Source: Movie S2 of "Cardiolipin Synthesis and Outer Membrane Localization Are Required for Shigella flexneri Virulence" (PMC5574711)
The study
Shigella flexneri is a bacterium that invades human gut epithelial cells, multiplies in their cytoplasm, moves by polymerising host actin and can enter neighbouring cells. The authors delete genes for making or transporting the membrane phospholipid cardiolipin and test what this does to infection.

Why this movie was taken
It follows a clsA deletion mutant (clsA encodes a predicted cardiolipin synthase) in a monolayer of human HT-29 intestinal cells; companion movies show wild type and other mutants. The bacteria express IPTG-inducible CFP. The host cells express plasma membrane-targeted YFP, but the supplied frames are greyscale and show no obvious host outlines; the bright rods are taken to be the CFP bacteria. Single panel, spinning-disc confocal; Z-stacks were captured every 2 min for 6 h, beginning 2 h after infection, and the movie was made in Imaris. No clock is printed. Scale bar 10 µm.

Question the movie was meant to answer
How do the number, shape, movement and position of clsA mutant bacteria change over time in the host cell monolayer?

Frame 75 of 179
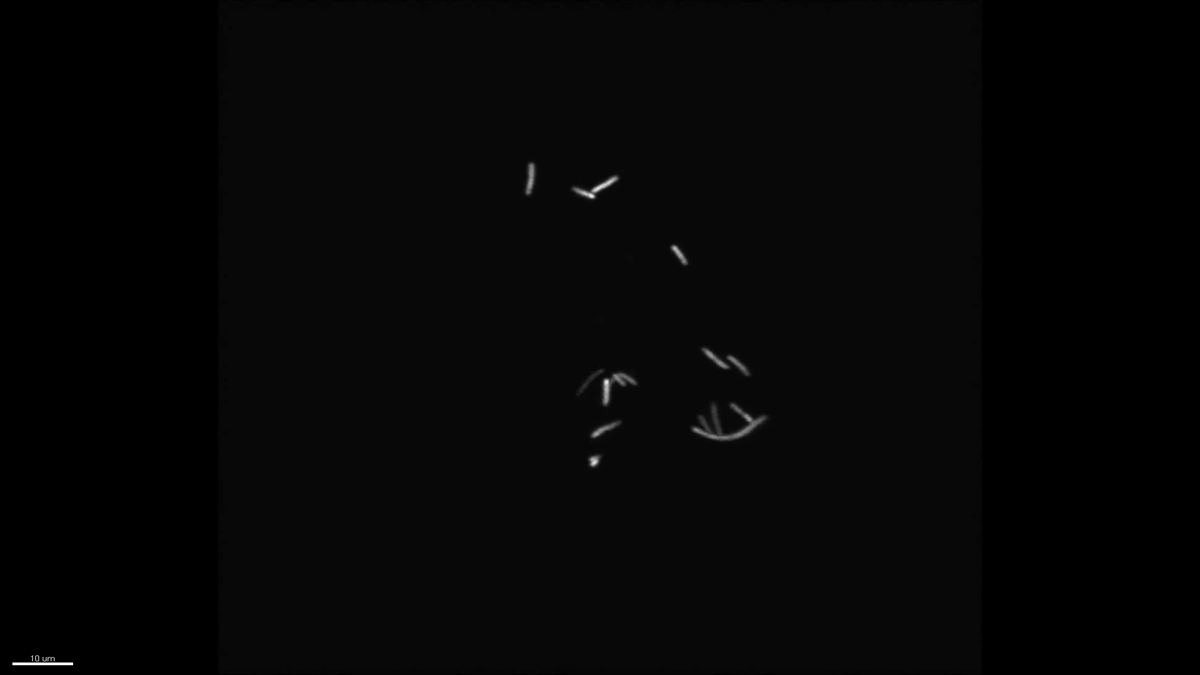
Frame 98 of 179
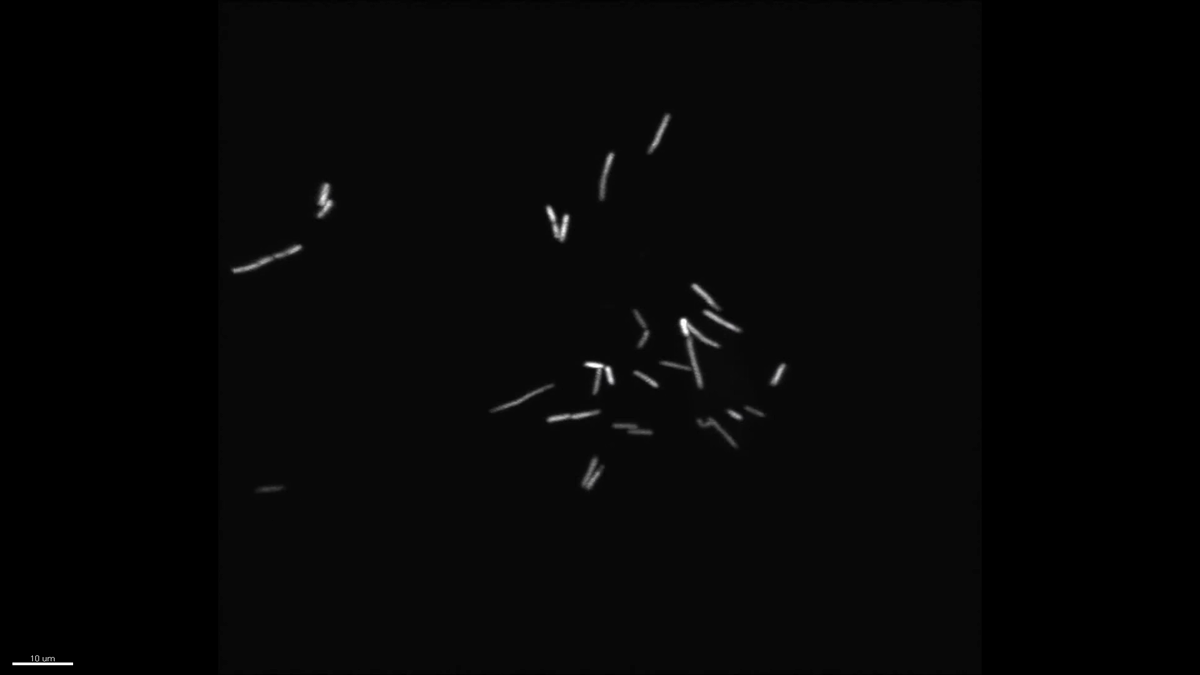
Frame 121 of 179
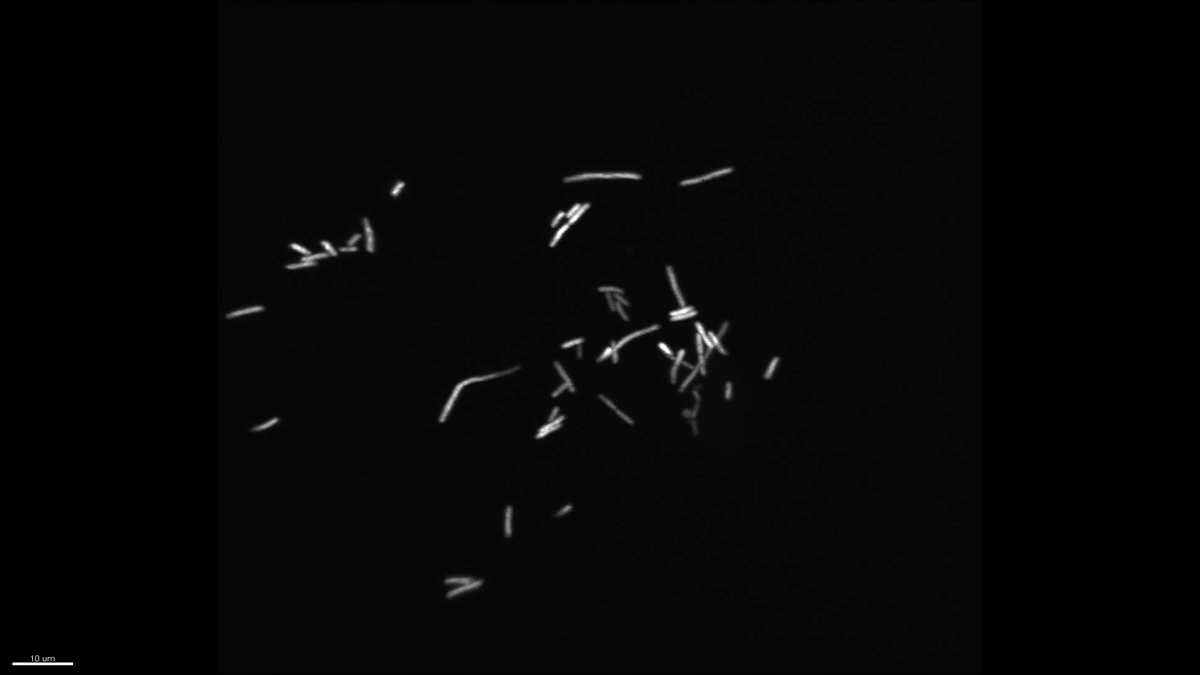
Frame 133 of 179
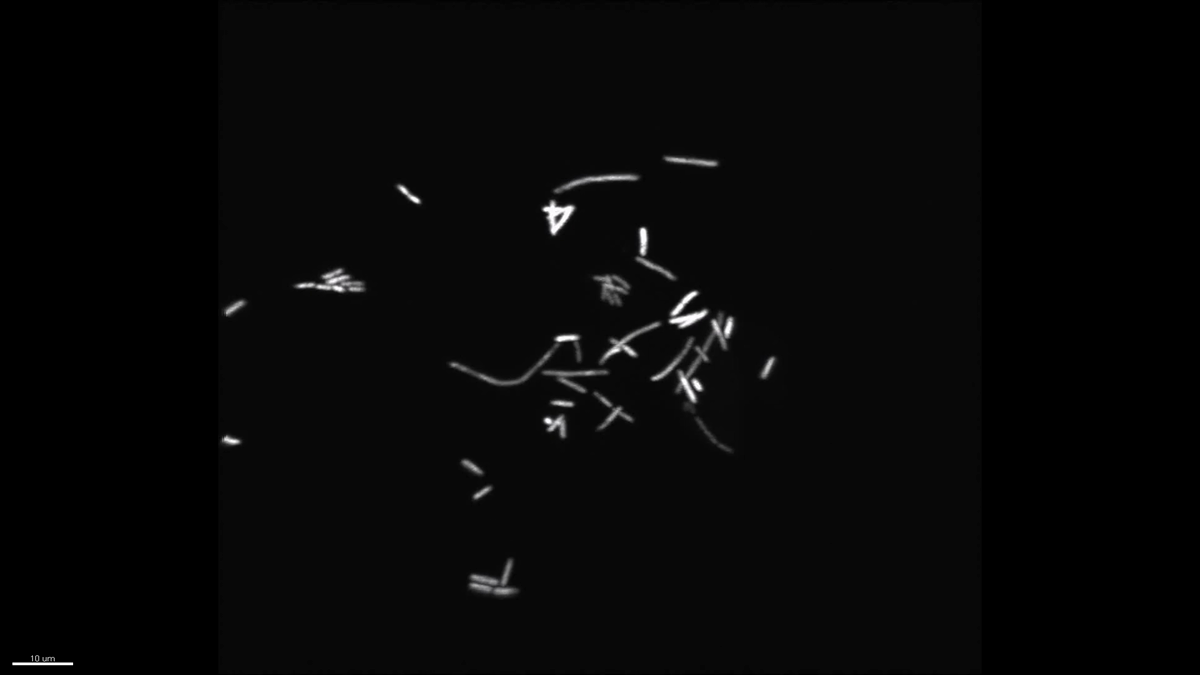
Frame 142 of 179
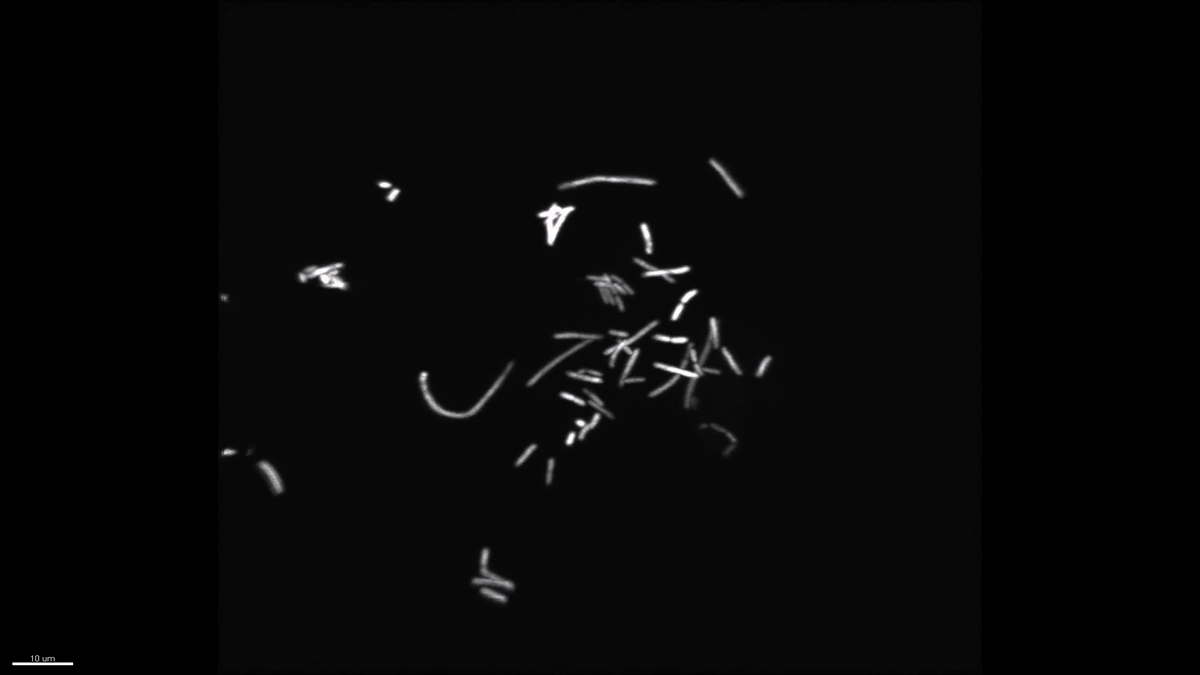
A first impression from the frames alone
A filament abruptly loses CFP and crumples as a bounded haze appears: probable lysis inside the host cytosol. Seen: the notes record a filament of about 18 µm losing more than half its CFP and shortening to about 13 µm in one 2 min step, then crumpling, while a faint haze fills roughly 10 by 20 µm around it. Inference: the envelope ruptured or became leaky. Lost turgor would explain the shortening and lost protein the dimming. A second filament later grows past twice that length without this fate, so length alone does not trigger it.

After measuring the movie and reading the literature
Long Shigella filament bursts inside its host cell
Within one two-minute step, one long mutant Shigella filament lost about three quarters of its fluorescent protein and began to shrink while a faint glow filled one host-cell-sized area and stayed there, as if the bacterium had burst and emptied into its host.

Missing first: without the raw stack, a membrane-integrity dye and counts per strain, neither CFP conservation nor cause can be tested. What follows rests on one event in one filament, in one of four movies.

Shigella lacking the cardiolipin synthase ClsA grow into filaments late in infection, as the paper describes. One filament in its Movie S2 meets an abrupt end. It lengthens from 15.5 µm at frame 82 to 18.8 µm at frame 95. One frame (2 min) later its integrated fluorescence has fallen 74% and it measures 13.2 µm; it then folds and shrinks to 6-7 µm (seen). Its width does not change while peak brightness falls threefold, and neighbouring bacteria stay steady, which argues against focus, bleaching or display changes. In the same frame a haze rises from about 0.3 to 2.1 grey levels inside a bounded 23 x 10 µm area, while control regions stay flat. It lasts to the end of the movie, though not steadily, and weak haze in other areas adds to it late. The first reader's description holds; haze and dimming are simultaneous.

The best explanation is rupture of the bacterial envelope, with CFP released into one host cell whose own membrane stayed closed. The haze recovers only about a fifth of the lost signal. A projection would undercount a thick dilute volume, so this neither proves nor refutes release. A large pore instead of full lysis remains possible.

Turgor loss alone poorly explains the later shortening. Before the event 57% of the filament lay outside the haze outline; then 38%, 15% and 0%, though 24% at frame 102. At 160 min Fig 6B shows the filament coinciding with a line of host membrane marker. A protrusion that collapsed is possible, at about one in three, but the outline may miss thin cell margins, and the figure is one slice 30 min earlier. Whether retraction caused or followed rupture is unresolved.

None of the three other movies shows a clear match; pbgA has an ambiguous haze step. A visibly longer filament in this movie survives. Nothing here links bursting to clsA or to length.

The text reports retracting protrusions but, as far as I read, no lysis, and argues against an integrity defect from detergent growth tests. Fig 6B prints the filament, and apparently its remnant, without comment. The nearest opened paper shows reporter loss from single lysing E. coli in vitro; cytosolic bacteriolysis is known in Listeria mutants by population assay. What is new is one such burst seen in cytosolic Shigella.

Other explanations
1. Slow or selective leak, or a pore (including host antibacterial proteins) without full rupture (0.08): one-step loss favours rupture, but 2 min sampling and about 20-25% retained signal cannot exclude it.
2. Depth change or defocus (0.03): width unchanged, fluorescence mostly does not return, haze unexplained. For: no raw stack, slight later ridge recovery, which shortening also explains.
3. Haze is host autofluorescence or YFP bleed-through from host damage, bacterial dimming secondary (0.03): onset coincides with one filament's loss and other bacteria in the area keep moving. For: weak haze appears in other areas late.
4. Fragmentation or division (0.01): no bright daughters; signal drops.
5. Bleaching, exposure or display change (<0.01): neighbours and background steady.
Within rupture: mechanical damage or protrusion collapse may be cause rather than consequence; the order is not resolved. That clsA deletion causes lysis is untested: n = 1, no per-strain rate.

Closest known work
Nearest opened: PMC3869158 (passages), single E. coli losing cytoplasmic GFP and leaving cell-shaped ghosts after osmotic downshock. Same: one-cell reporter loss with a body remaining. Differs: in vitro shock, short cells chosen, no host.
PMC5362031 (passages): Listeria mutants lysing in the host cytosol, by population luciferase reporter. Same: cytosolic bacteriolysis. Differs: Gram-positive, no single-cell burst seen.
PMC6299245 (passages): Shigella, cardiolipin, septin cages and drug-induced filaments; no rupture described in the passages read.
Abstract only: PMC8372035 (beta-lactam lysis of single cells); PMC5727416 (mouse GBPs promote lysis of cytosolic bacteria).
Left as new: one cytosolic Shigella filament seen bursting, with reporter confined to one host cell for hours. No retrieved paper shows this; the search covered only open PMC titles and abstracts.

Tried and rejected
Threshold-component tracing of the filament was contaminated by crossing rods and replaced by a path trace with hand-set ends. Automated haze-area counts were dominated by encoder and background glitches and replaced by fixed-region means. The first brightened crop missed the target. Late weak haze elsewhere in the main movie comes in single grey-level steps and was not assigned to a burst. Figure-to-movie alignment was by eye because figures are not available to scripts.

